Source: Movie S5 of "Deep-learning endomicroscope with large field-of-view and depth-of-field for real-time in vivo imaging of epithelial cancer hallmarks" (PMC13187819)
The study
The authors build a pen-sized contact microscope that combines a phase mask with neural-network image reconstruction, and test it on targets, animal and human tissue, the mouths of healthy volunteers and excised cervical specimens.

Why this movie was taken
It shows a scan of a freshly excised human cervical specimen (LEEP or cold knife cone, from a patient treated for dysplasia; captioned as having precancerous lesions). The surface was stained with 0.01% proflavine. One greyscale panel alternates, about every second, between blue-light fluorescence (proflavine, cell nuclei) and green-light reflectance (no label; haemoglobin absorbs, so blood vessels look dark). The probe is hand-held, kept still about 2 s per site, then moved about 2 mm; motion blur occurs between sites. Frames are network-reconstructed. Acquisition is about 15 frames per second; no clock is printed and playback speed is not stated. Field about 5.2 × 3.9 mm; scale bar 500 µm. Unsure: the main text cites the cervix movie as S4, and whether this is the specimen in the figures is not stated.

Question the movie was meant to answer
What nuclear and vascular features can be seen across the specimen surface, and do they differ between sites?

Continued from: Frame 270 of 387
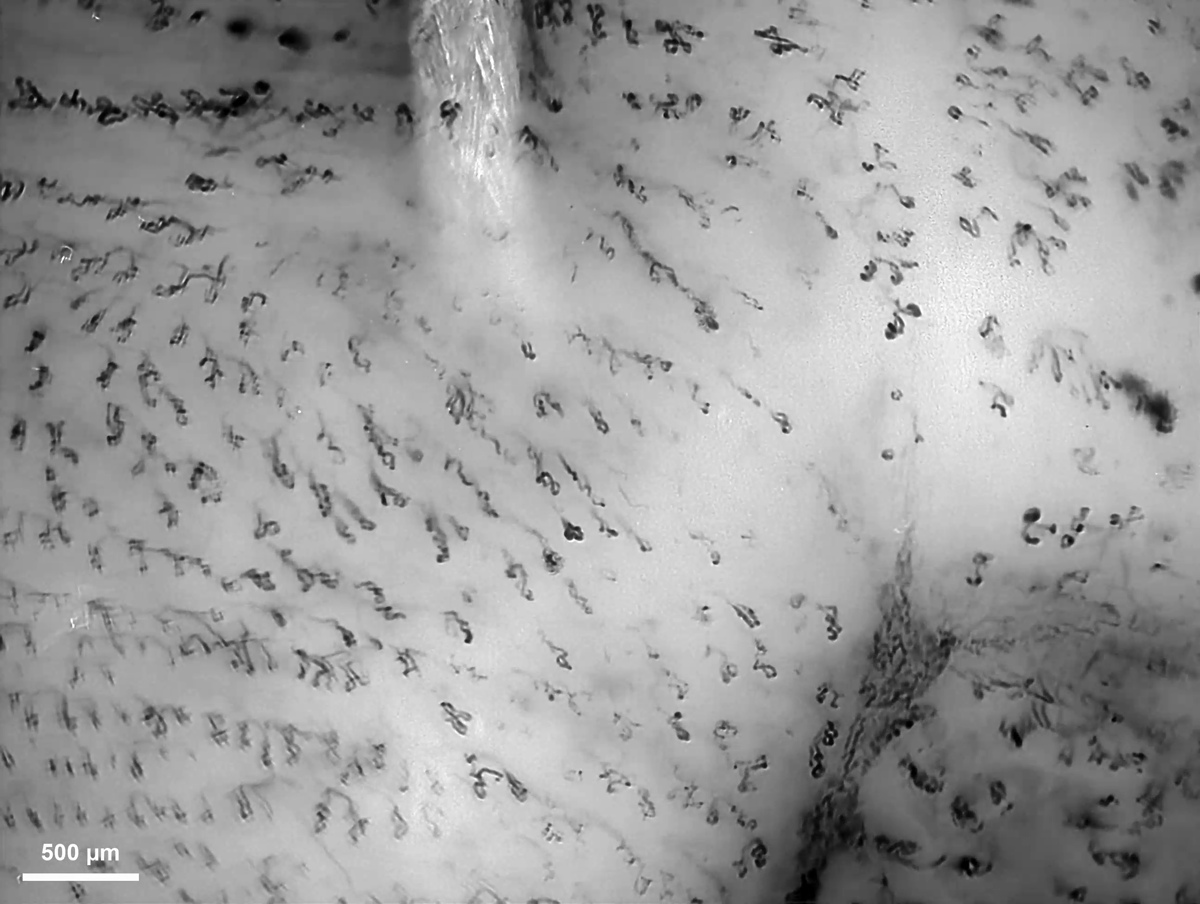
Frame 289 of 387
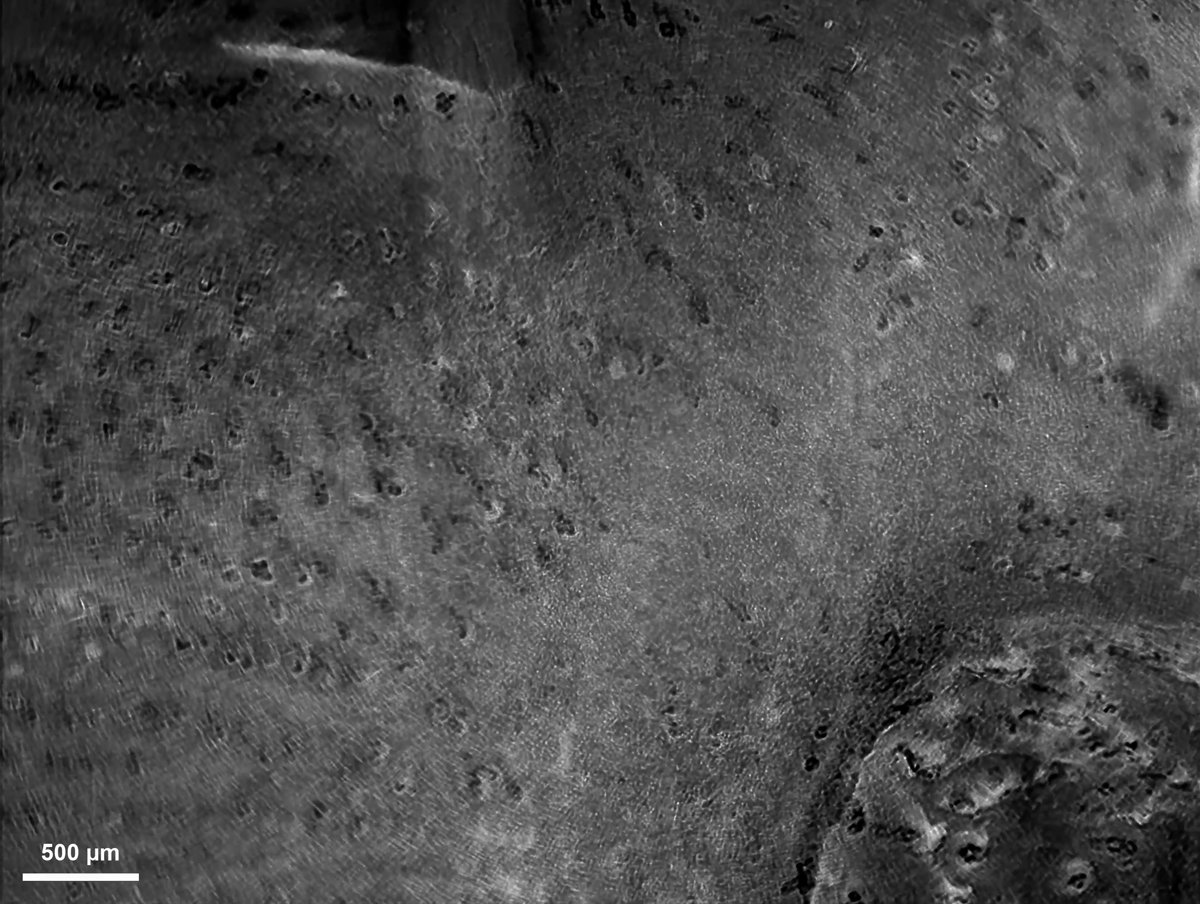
The specimen does not visibly change: its loops stay nearly fixed and keep their blood through the green phase, then lose their limbs abruptly as the light turns blue. The paired views instead clarify the cleft.

Fine proflavine points, probably superficial nuclei, run unbroken across the thin seam and over the tip of the dark mesh. The epithelium is therefore probably continuous there, and what I called a furrow narrowing to a seam may be partly blood-filled vessels beneath it rather than an open crease. The mesh grows darker toward the lobed patch, where its vessels may rise closer to the surface, or blood may coat it.

Within the patch, some dark hollows coincide with thick, coiled loops, and flat vessels run along its margin. It is thus vascular tissue, perhaps raised or eroded, although pooled stain could exaggerate the sharp edge. Its nuclei remain unresolved, so dysplasia cannot be judged. Nearby, a blurred body stays dark under both lights, suggesting leaked or clotted blood.

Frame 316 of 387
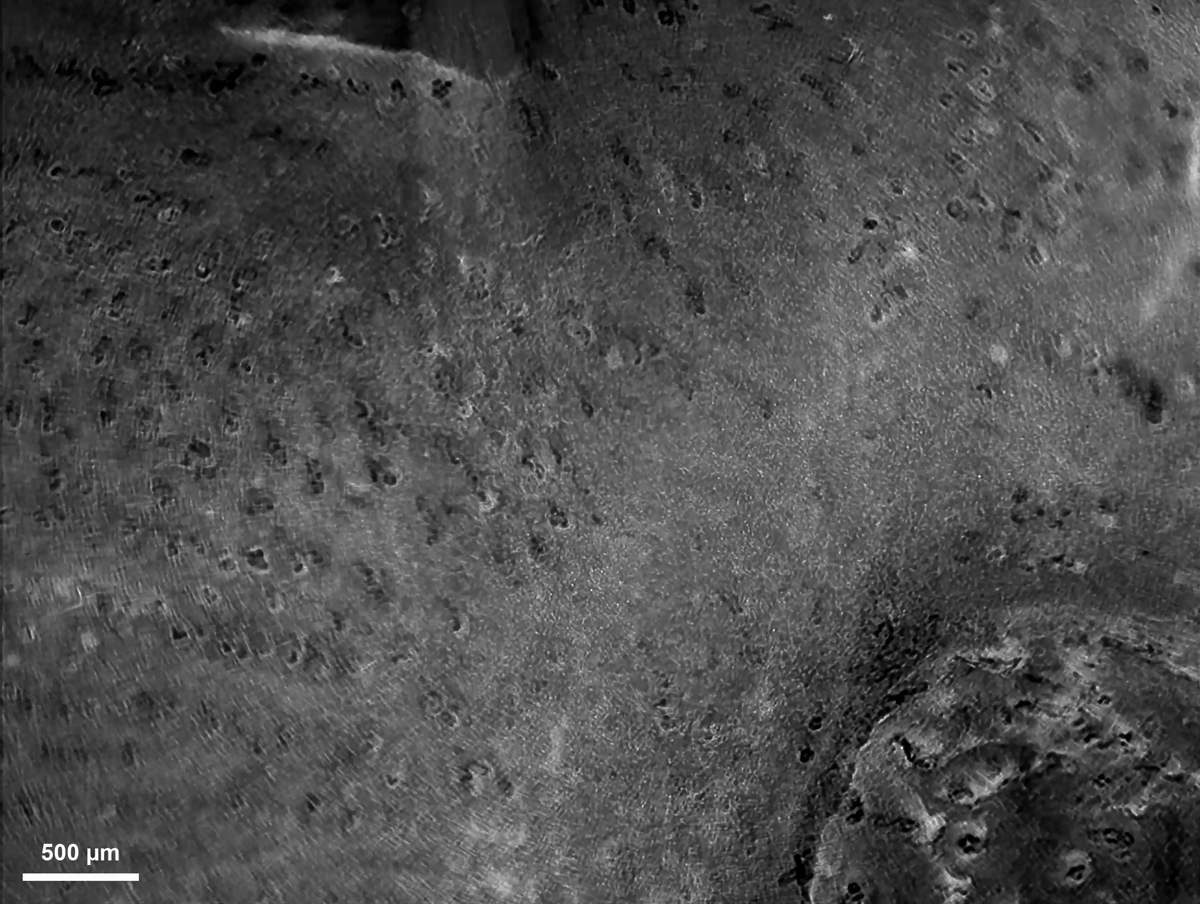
The specimen does not visibly change: its vessels keep their blood through a full green phase, and the tissue slides only about 30–60 µm before proflavine again reports the surface.

The green view resolves much of the dark mesh into interlaced strands. From its corner, a spray of finer, branching vessels spreads along the lobed patch's margin, and one branch lines up with a dark slit inside the patch in the proflavine view. This favours a superficial vascular network over blood lodged in a crease, though clinging blood may darken parts of it.

The patch's bright margin has no bright counterpart in reflectance, where coiled loops lie in a fairly smooth grey background. On the cleft side, however, the mesh ends abruptly along the patch's rounded lobe, so the vascular pattern does change there; elsewhere fine vessels carry on past the margin. The boundary therefore probably combines surface relief, epithelial change or retained stain with a local change of vessels, rather than a complete break in the vascular bed.

Branching vessels can be atypical in neoplasia, but also occur over metaplastic or inflamed epithelium and retention cysts. With the patch's nuclei unresolved, I still cannot assign a cause.

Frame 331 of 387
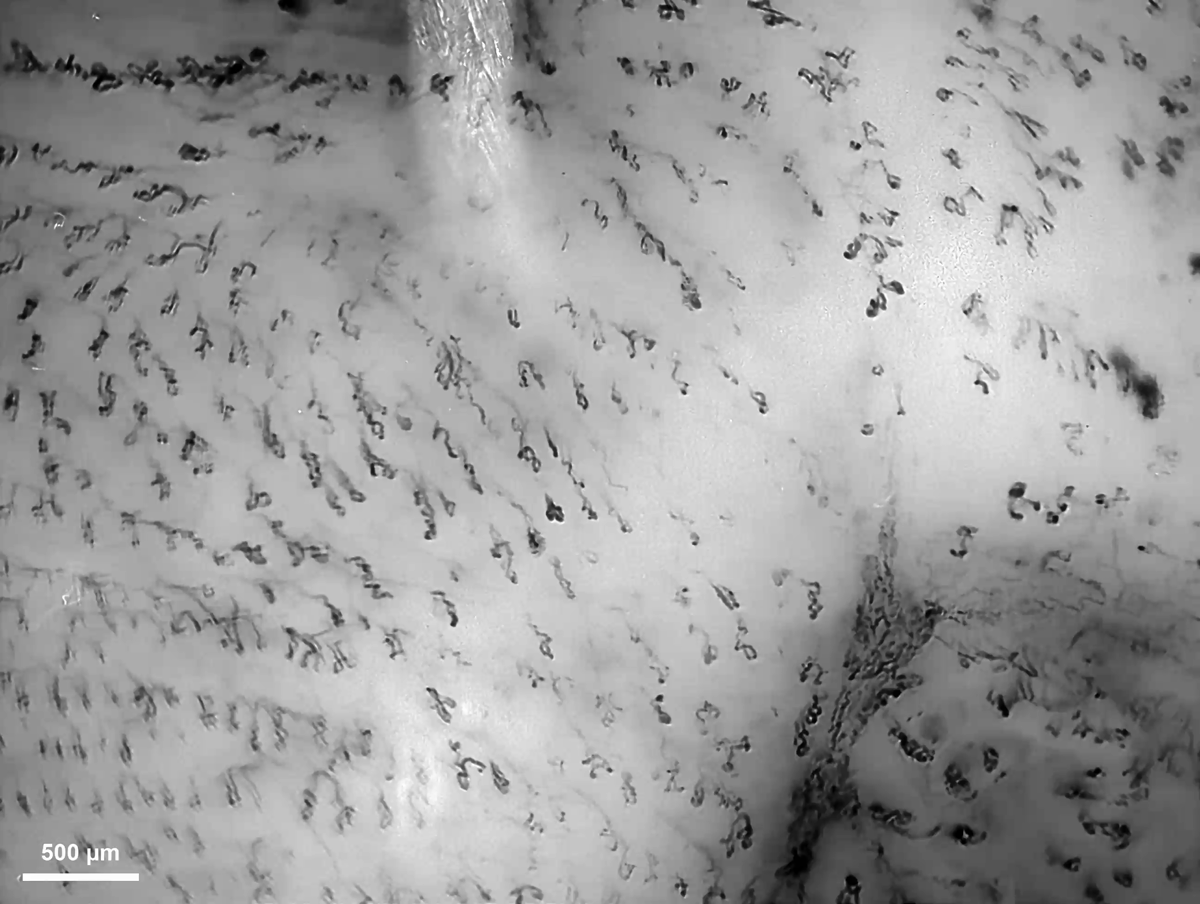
The specimen does not visibly change: through the rest of the blue phase and the switch to green, its loops drift only a few tens of micrometres and keep their blood.

The paired views now suggest that the dark mesh slopes in depth. Its body is dark in both lights, but its tapering tip and the spray of fine vessels along the lobed patch appear clearly only in reflectance. The proflavine view shows fairly even grain over both places, probably superficial nuclei. These vessels therefore probably run beneath intact epithelium and rise toward the patch, so my statement that the mesh looks the same in both lights needs limiting to its body.

Inside the patch, several dark, bright-rimmed hollows align with thick hairpins or coils, which supports blood-rich papillae near the surface. Other hollows have no clear vessel and may be surface relief. The patch's nuclei remain unresolved, so dysplasia, metaplasia and inflammation all stay possible.

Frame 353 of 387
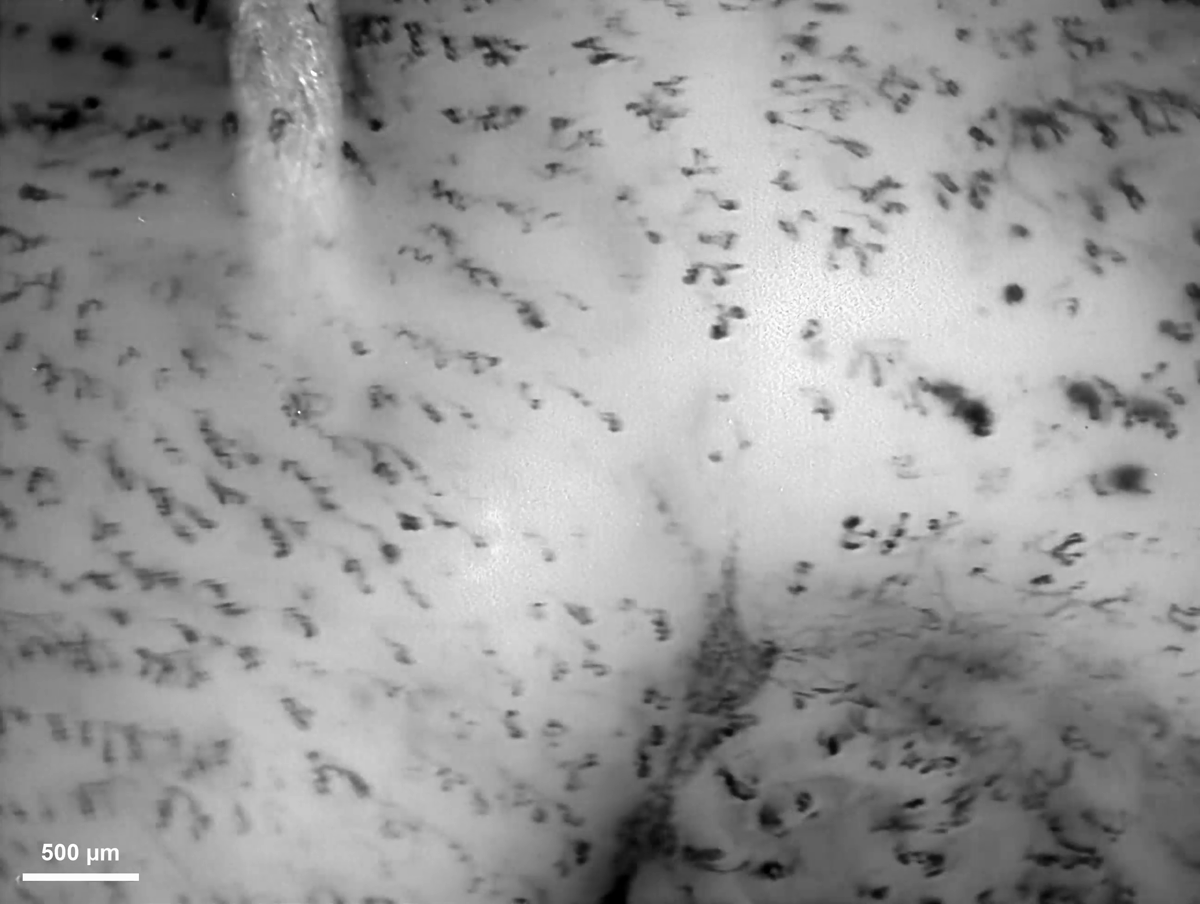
The specimen's vessels keep their trapped blood through a full proflavine phase, then slide together by about 0.7 mm as the probe moves and green light returns. The vanishing fine limbs and softer loops are motion blur, not drainage.

Proflavine shows more of the lobed patch: its bright margin continues as a long arc. The even carpet of fine grain, probably superficial nuclei, ends there, but similar fine points reappear in parts of the patch, such as its rounded lobe, between bright folds, dark hollows and smoother areas. Some covering cells therefore probably remain, so the patch need not be wholly stripped. Just outside, in a dim band, small dark-cored loops persist, so blood-filled papillae probably approach the surface up to the border. The arc suits a raised or differently covered area better than a local contact flaw, though stain held along a step remains possible. The size and crowding of the patch's nuclei stay unresolved.

Newly exposed tissue holds several blurred dark bodies, some grading into loop clusters, near a branching, strongly fluorescent line that may be stain or mucus in a crease. My single leaked clot is therefore less certain; congested, out-of-focus loops could explain them equally well.

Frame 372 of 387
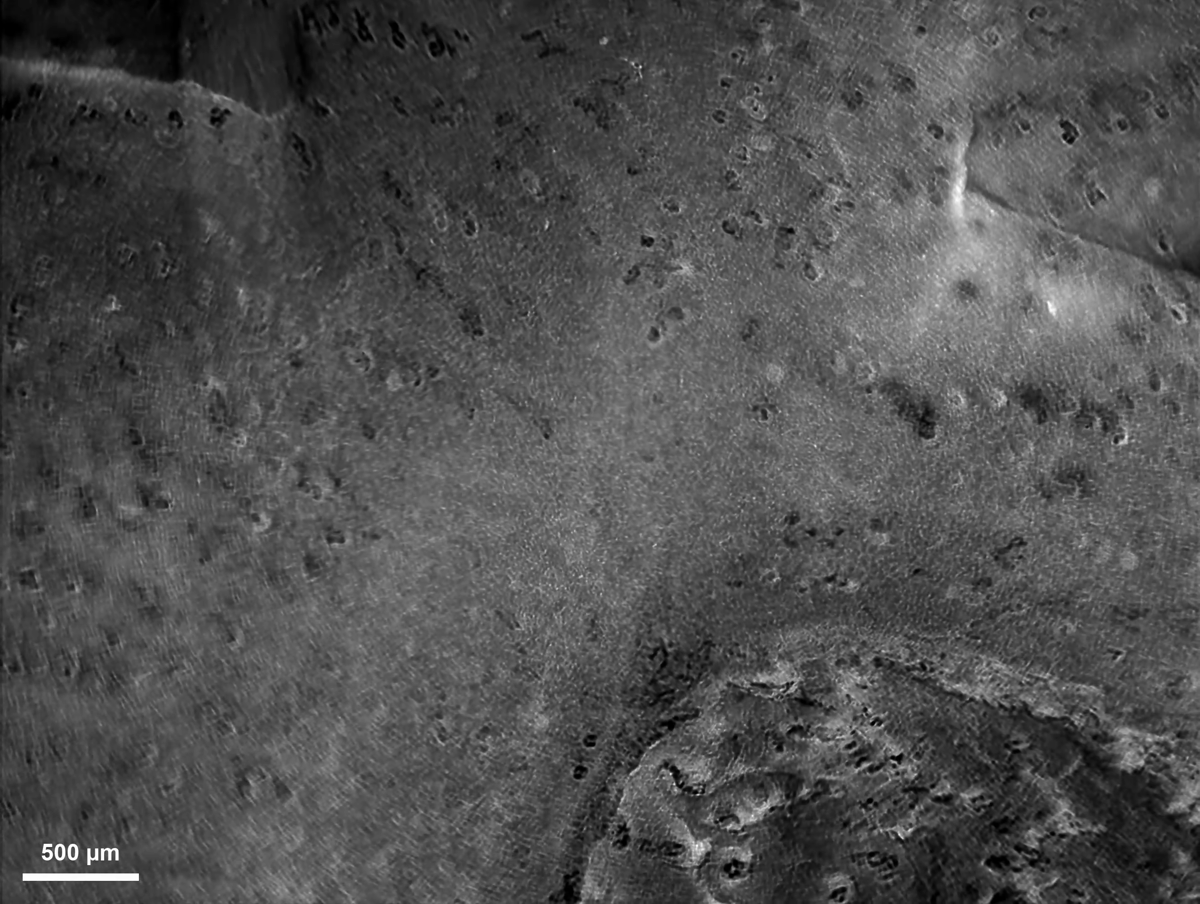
The vascular bed keeps its blood as the probe settles: tissue slides about 260 µm and spreads back by 1–2% after the drag, loops and the mesh's interlaced strands sharpen, and proflavine then replaces the vessel view abruptly.

The mesh's upper body still shows short, crossing dark strands among the nuclear grain, while its tip and the finer spray largely disappear. This supports a vascular network rising toward the surface beside the lobed patch. The patch's rounded border now looks ragged along part of its arc. A frayed epithelial edge over an eroded or differently covered area is plausible, but trapped mucus holding stain could look similar. Fine points persist in places just inside the border, too small to judge nuclear size, so epithelium may be thinned or patchy there rather than absent.

The blurred bodies stay dark under both lights and fuzzy beside sharp loops, so motion does not explain them. Several adjoin loops in a row, suggesting congested papillae or blood leaked around them.

Loops lie on both sides of the branching fluorescent line, with only a faint, thin dark trace along part of it in reflectance, so it probably marks a shallow surface crease or fluid edge rather than a cut through the vascular bed. The surrounding grain shows no distinct crowded focus.

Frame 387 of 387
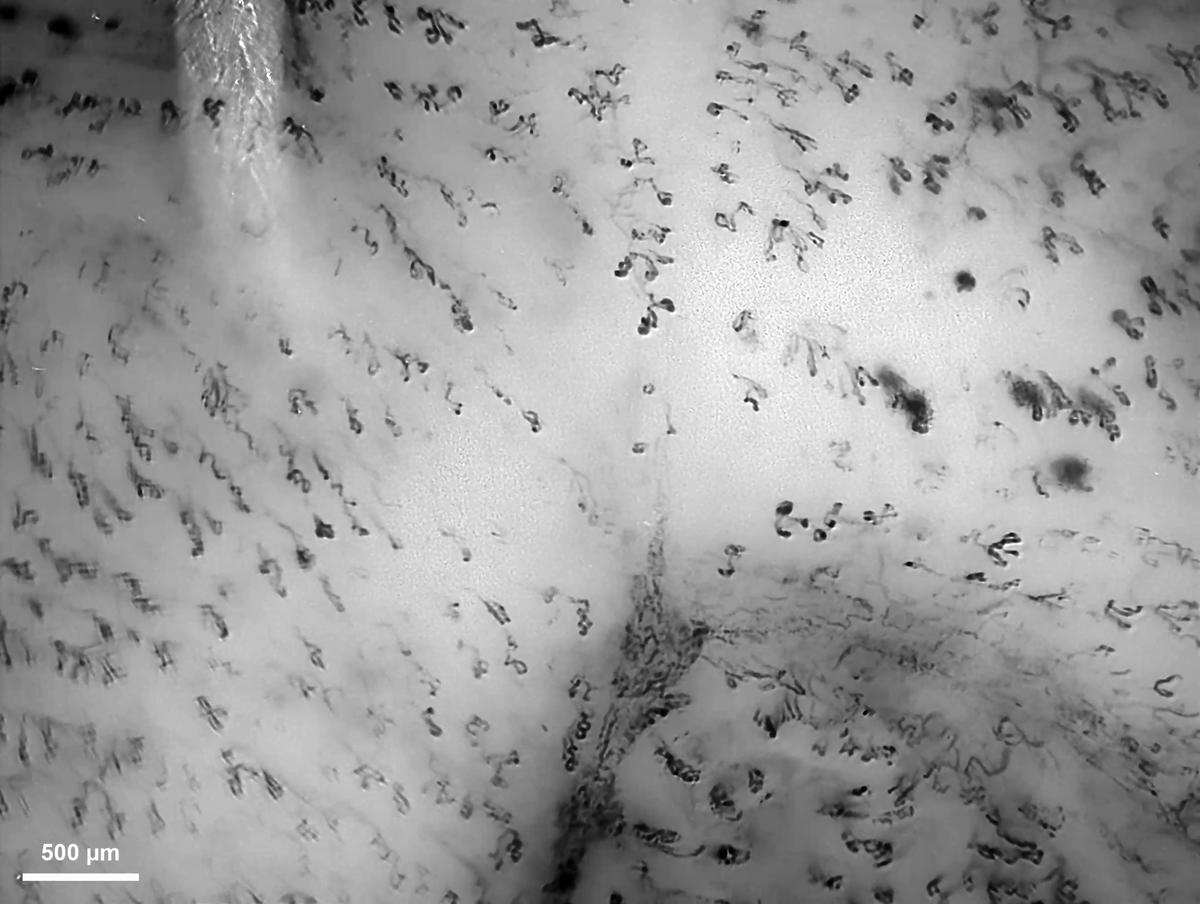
The specimen's vessels keep their trapped blood to the end: as the light turns green, the loops reappear abruptly, then drift only a few tens of micrometres.

The vascular bed crosses the lobed patch's ragged border. Where proflavine showed that bright margin, reflectance shows no matching edge, only a hazy dark band of long, wavy vessels reaching from the mesh along and across it. This favours a change in the covering epithelium, surface relief or retained stain over a cut through the stroma. On the cleft side it differs: the dense mesh stops sharply at the patch's rounded lobe. The haze probably comes from deeper or denser blood, which may also absorb blue light and contribute to the dim fluorescence I noted outside the border.

Overall, vessels clearly differ between regions: slender, rowed hairpins, a vessel-poor band, then coiled loops with a branching network. Probable nuclei looked fairly even outside the patch; inside it fine points appear only in places, among folds and hollows, and their size and crowding stay unresolved. The patch is therefore the most distinctive site, but neoplasia, metaplasia, inflammation and erosion cannot be separated without histology.

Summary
Stratified squamous epithelium, which has no vessels of its own, probably covers most of this cervix and was fed by capillary loops rising in stromal papillae. After excision flow has stopped, but haemoglobin trapped in the loops still shows them. About every 14 frames (roughly 1 s at 15 frames per second), the view alternates between proflavine, reporting superficial nuclei, and green reflectance, reporting blood.

Slender hairpins in rows dominate the first views (frames 1–111), including after a slide of about 0.6 mm (frames 15–41). After another slide of 0.6 mm (about 108–134), loops thin out toward a vessel-poor band under an even carpet of probable nuclei (frames 134–234). A move of about 1.1 mm (about 228–252) reveals a lobed patch with thick, coiled loops and a dark vascular mesh beside it. The last move (about 340–362) shows more of its rounded border and several diffuse dark bodies.

No loop visibly fills or empties over about 26 s. The tissue does deform: in the larger moves the loops are pressed together by about 3–5% across the slide and sheared, then mostly spread back over one to a few seconds, as expected of soft, elastic tissue dragged by a probe. Other changes within a site come from lighting and drift; changes between sites are spatial differences in the tissue.

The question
The movie answers partly. For vessels, the answer is clear: rowed hairpins (frame 111), a vessel-poor band, then coiled loops and a branching mesh at the patch (frame 387) differ in shape, density and order. In sampled areas, blood-filled vessels cover about 10–11% of the rowed region, 3–5% of the band and 17–18% of the patch, where the thickest are also wider. In colposcopy, coarse punctation was specific for high-grade lesions but present in only about 28% of them [PMC8223298], so this pattern suggests a site without naming its cause.

For nuclei, it is weak. Fine proflavine points, probably nuclei, move with the tissue and look fairly even across the vessel-poor band (frames 201, 289), with no distinct crowded focus. At the patch this carpet gives way to bright folds and hollows with fine points only in places (frames 289, 372), a real difference in surface appearance. Nuclear size cannot be judged anywhere, and contact, focus and reconstruction texture limit comparison between sites. The movie therefore maps vascular differences but cannot identify the precancerous area without histology.

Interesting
1. The even nuclear carpet ends at the patch's border, and fine points return only patchily inside, yet vessels cross the ragged arc (frames 372, 387). On the cleft side, the mesh stops at the lobe. The covering epithelium may change, through metaplasia, neoplasia or partial erosion, over largely continuous stroma. I am fairly sure of the mismatch along the arc and unsure of its cause; stain held along a step could contribute. Registered serial sections with p16, Ki-67 and keratin staining would test this.

2. The loops thin out into a vessel-poor band, and many on its near side lean toward it (frames 201, 387). Papillae may be fewer there, or deeper under thicker epithelium, with tilt set by stroma or probe drag. Sparse visible loops are clear; the reason is uncertain. Optical sectioning, CD31-stained sections and rescanning at controlled pressure would separate these.

3. Diffuse bodies, dark under both lights, adjoin sharp loops (frame 387), and similar ones lie beside the reflective film from early on (frames 15, 134), so they are not special to the patch. They may be congested papillae, out-of-focus vessels or leaked blood, perhaps from surgery. My confidence is low to moderate. CD31 with red-cell staining, and imaging before excision, would test it.

